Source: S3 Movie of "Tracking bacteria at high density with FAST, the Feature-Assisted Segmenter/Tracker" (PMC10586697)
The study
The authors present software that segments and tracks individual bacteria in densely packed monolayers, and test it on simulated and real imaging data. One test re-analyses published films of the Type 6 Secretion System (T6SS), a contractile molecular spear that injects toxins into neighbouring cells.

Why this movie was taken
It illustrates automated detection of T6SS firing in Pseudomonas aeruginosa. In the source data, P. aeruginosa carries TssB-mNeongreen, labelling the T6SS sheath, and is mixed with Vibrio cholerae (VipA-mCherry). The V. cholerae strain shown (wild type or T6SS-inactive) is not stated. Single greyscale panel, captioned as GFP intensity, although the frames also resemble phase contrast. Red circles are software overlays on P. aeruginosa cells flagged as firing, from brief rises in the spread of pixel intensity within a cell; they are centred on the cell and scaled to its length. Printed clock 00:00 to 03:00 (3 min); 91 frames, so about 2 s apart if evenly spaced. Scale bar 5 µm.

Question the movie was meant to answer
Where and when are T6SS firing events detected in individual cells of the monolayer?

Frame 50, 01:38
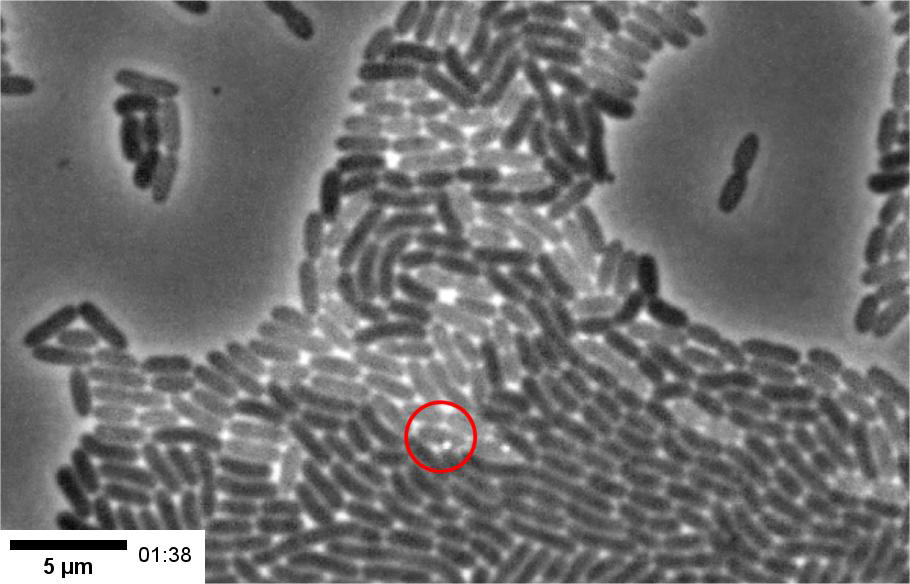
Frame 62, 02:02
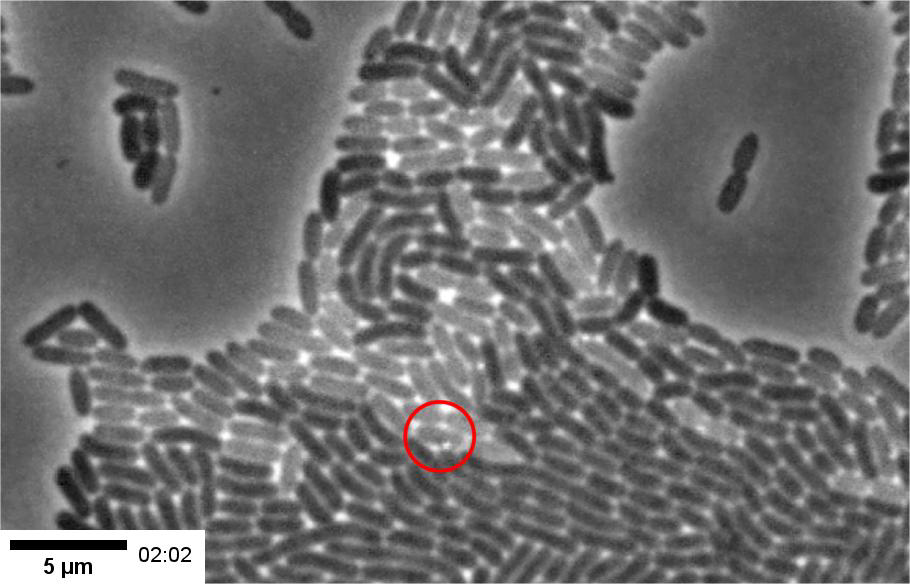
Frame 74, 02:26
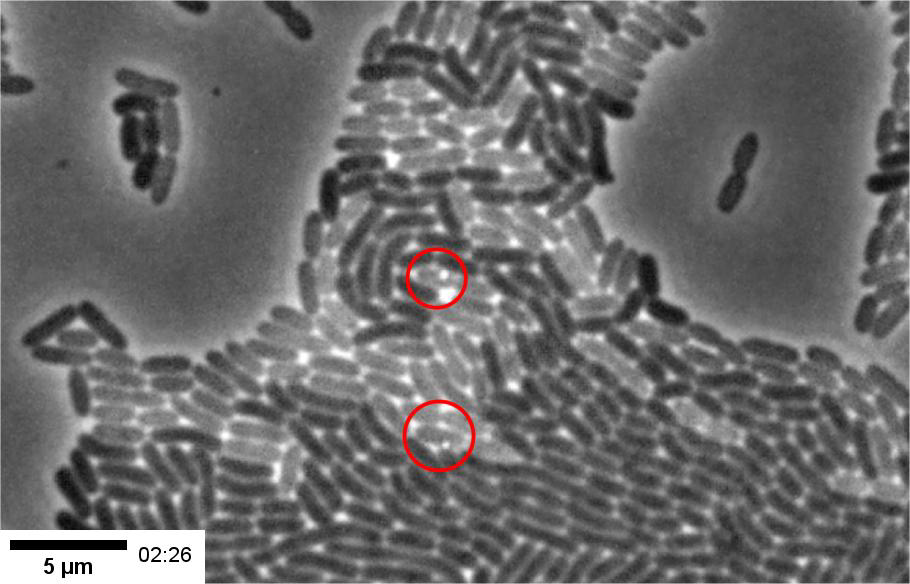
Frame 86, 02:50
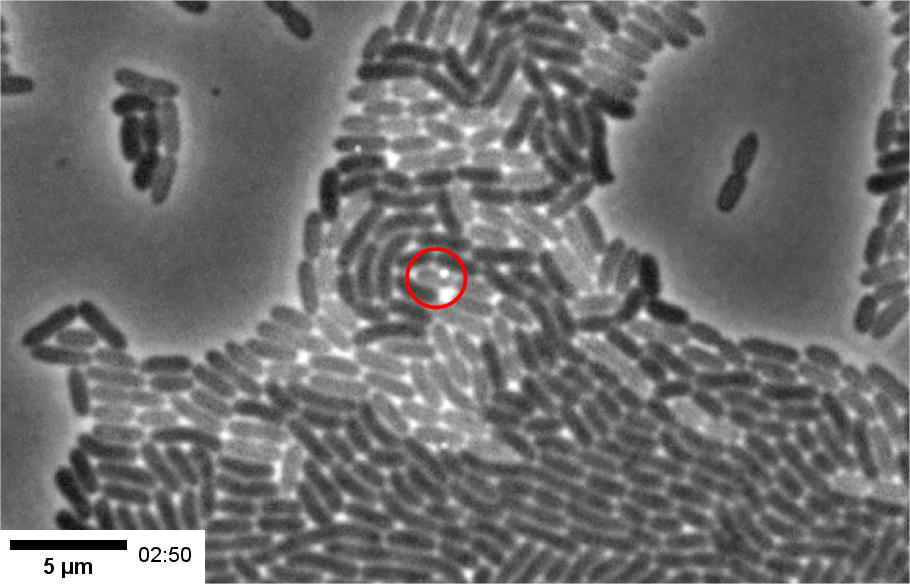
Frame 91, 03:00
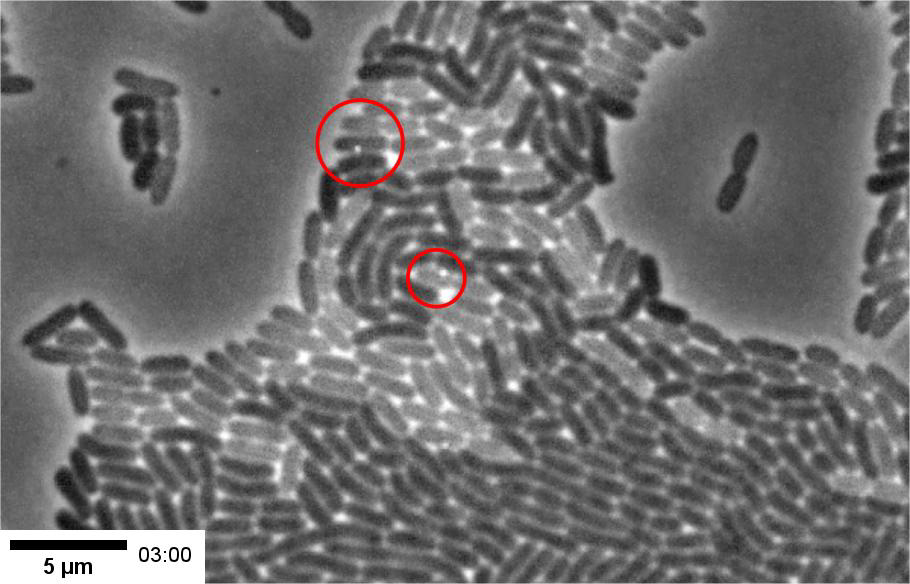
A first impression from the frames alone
Faint short-lived focus followed by a strong focus lasting at least 38 s at one site. The rod shows a faint focus at about 02:06-02:16, nearly loses it, then gains a much brighter one in about one 2 s step at 02:22 that is still present, slightly dimmer, at 03:00. Successive assemblies in one cell at one place therefore seem to differ in both size and lifetime. Inference: the first could be an aborted or early-fired short sheath and the second a full one, or the abrupt brightening could be contraction concentrating an extended sheath that was already growing below detection. The adjacent bright gap is roughly constant, which argues against refocusing.

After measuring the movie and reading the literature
One cell fires twice from one spot
In one bacterium a small, short-lived toxin-spear sheath appears and fades, and seconds later a larger one grows from the same spot, snaps short and starts to fade: most likely ordinary repeat firing, and the paper's own Figure 6 almost certainly plots this very cell.

When Vibrio cholerae stabs it, Pseudomonas aeruginosa answers by building its own H1-T6SS at the damaged spot, often repeatedly. The two foci in this pale rod are most simply two rounds of that reply. This rests on one cell in one movie. Raw GFP, ClpV, faster sampling and the mCherry channel were not available, so cause and mechanism are untested.

The weak focus is real. It appears within 2 s at 02:06, holds until 02:16 and has more than halved by 02:20, well above the preceding two minutes. At 02:22 signal at the same spot rises about four-fold and persists to 03:00. Weak and later foci lie about 40 nm apart, below optical resolution.

The first reader missed what follows. For about 20 s the strong focus lengthens across the cell. Between 02:40 and 02:42 it shortens and its centre jumps 2.26 px, about 0.1 µm, back to where it began; no other step between 02:22 and 03:00 exceeds 0.67 px (18 steps). I read this as contraction. One measurement goes partly against it: integrated signal falls 9-15% in fixed apertures and 18% with annulus subtraction, although one series rose 6%. An ideal contraction would conserve signal; a merged, partly clipped 8-bit display may not.

The reader's suggestion that the 02:22 brightening is itself contraction is contradicted: that step adds signal, and the shortening comes 20 s later. A short first sheath followed by a full one remains compatible. So does a single assembly that stalls and restarts, because plain apertures keep 40-65% of the weak signal in the last frame before the jump.

Weak, brief foci were picked out by eye at two other strong sites, there after the strong one. At one of them the ratio is 52% on a second measure, and at the other the weak focus is up to 0.13 µm away. A separate class of weak shots is not established.

The source paper almost certainly plots this cell. Figure 6A turned 180 degrees has the same neighbours, and Figure 6E has a small step at about 126-138 s, a rise at 140 s, a drop at about 161 s and baseline by about 190-200 s. The text found does not remark on the precursor. The nearest paper, PMC7589516, reports 1-6 contractions per site, median 2, n = 500, in the same strain pair; repeats at one site are also described in checks.

So the observation stands and its biology is known. The only part not found discussed is that successive sheaths differ in size and lifetime, and that needs raw GFP films.

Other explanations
1. One assembly with a stalled nucleation stage that then elongates: about 14%. For: same site; frame 71 still holds 40-65% of the weak signal in plain apertures. Against: signal falls over two frames before the jump, to noise level with annulus subtraction.
2. One sheath drifting or tilting through focus: about 2%. For: signal drop at the snap. Against: no matching step in nearby sharpness.
3. Two cells or two nearby sites: about 3%. Against: 40 nm offset; not excluded at this resolution.
4. 02:22 is contraction of an undetected sheath: under 1%. Against: 4-fold rise, then lengthening.
5. Display, splice or circle artefact: under 1%. The weak focus predates the circle, and Fig 6E has the same time course.

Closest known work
Nearest: PMC7589516 (opened), evidently the source of the films: same strain pair, 2 s sampling, 5 min. P. aeruginosa contracts 1-6 times at one site (median 2, n = 500), kymographs in Fig 4a. Same: repeated firing at one site. Left as new: only the unequal size and lifetime of successive assemblies, which the passages read do not discuss; its kymographs could not be viewed and may show it.
PMC11881912 (opened): AFM indentation gives an initial assembly plus one to seven more from the same site; mean assembly time 9±3 s, against about 20 s for the strong sheath here.
PMC6657622 (opened): several TssB assembly-contraction rounds at one site; single rounds there average 144±24 s, longer than here.
PMC11323562 (opened): dueling between P. aeruginosa.
PMC10618060 (abstract only): in Serratia the site varies between events.

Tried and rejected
Refocus, drift, flicker, circle overlay and gap bleed-through do not explain it. Contraction at 02:22 rejected (4-fold rise). My first statement that the snap loses no integrated signal is withdrawn: fixed apertures show a 9-18% fall. 'Weak always precedes strong' rejected: two other sites show the reverse. Detectors returned 237 candidates, many of them slow gap changes, then 72 fast-rise candidates and 30 sites, not screened by eye, so no population rate is claimed. The automatic detector did not separate the two foci in this cell. A check failed for a missing module; a check printed nothing.

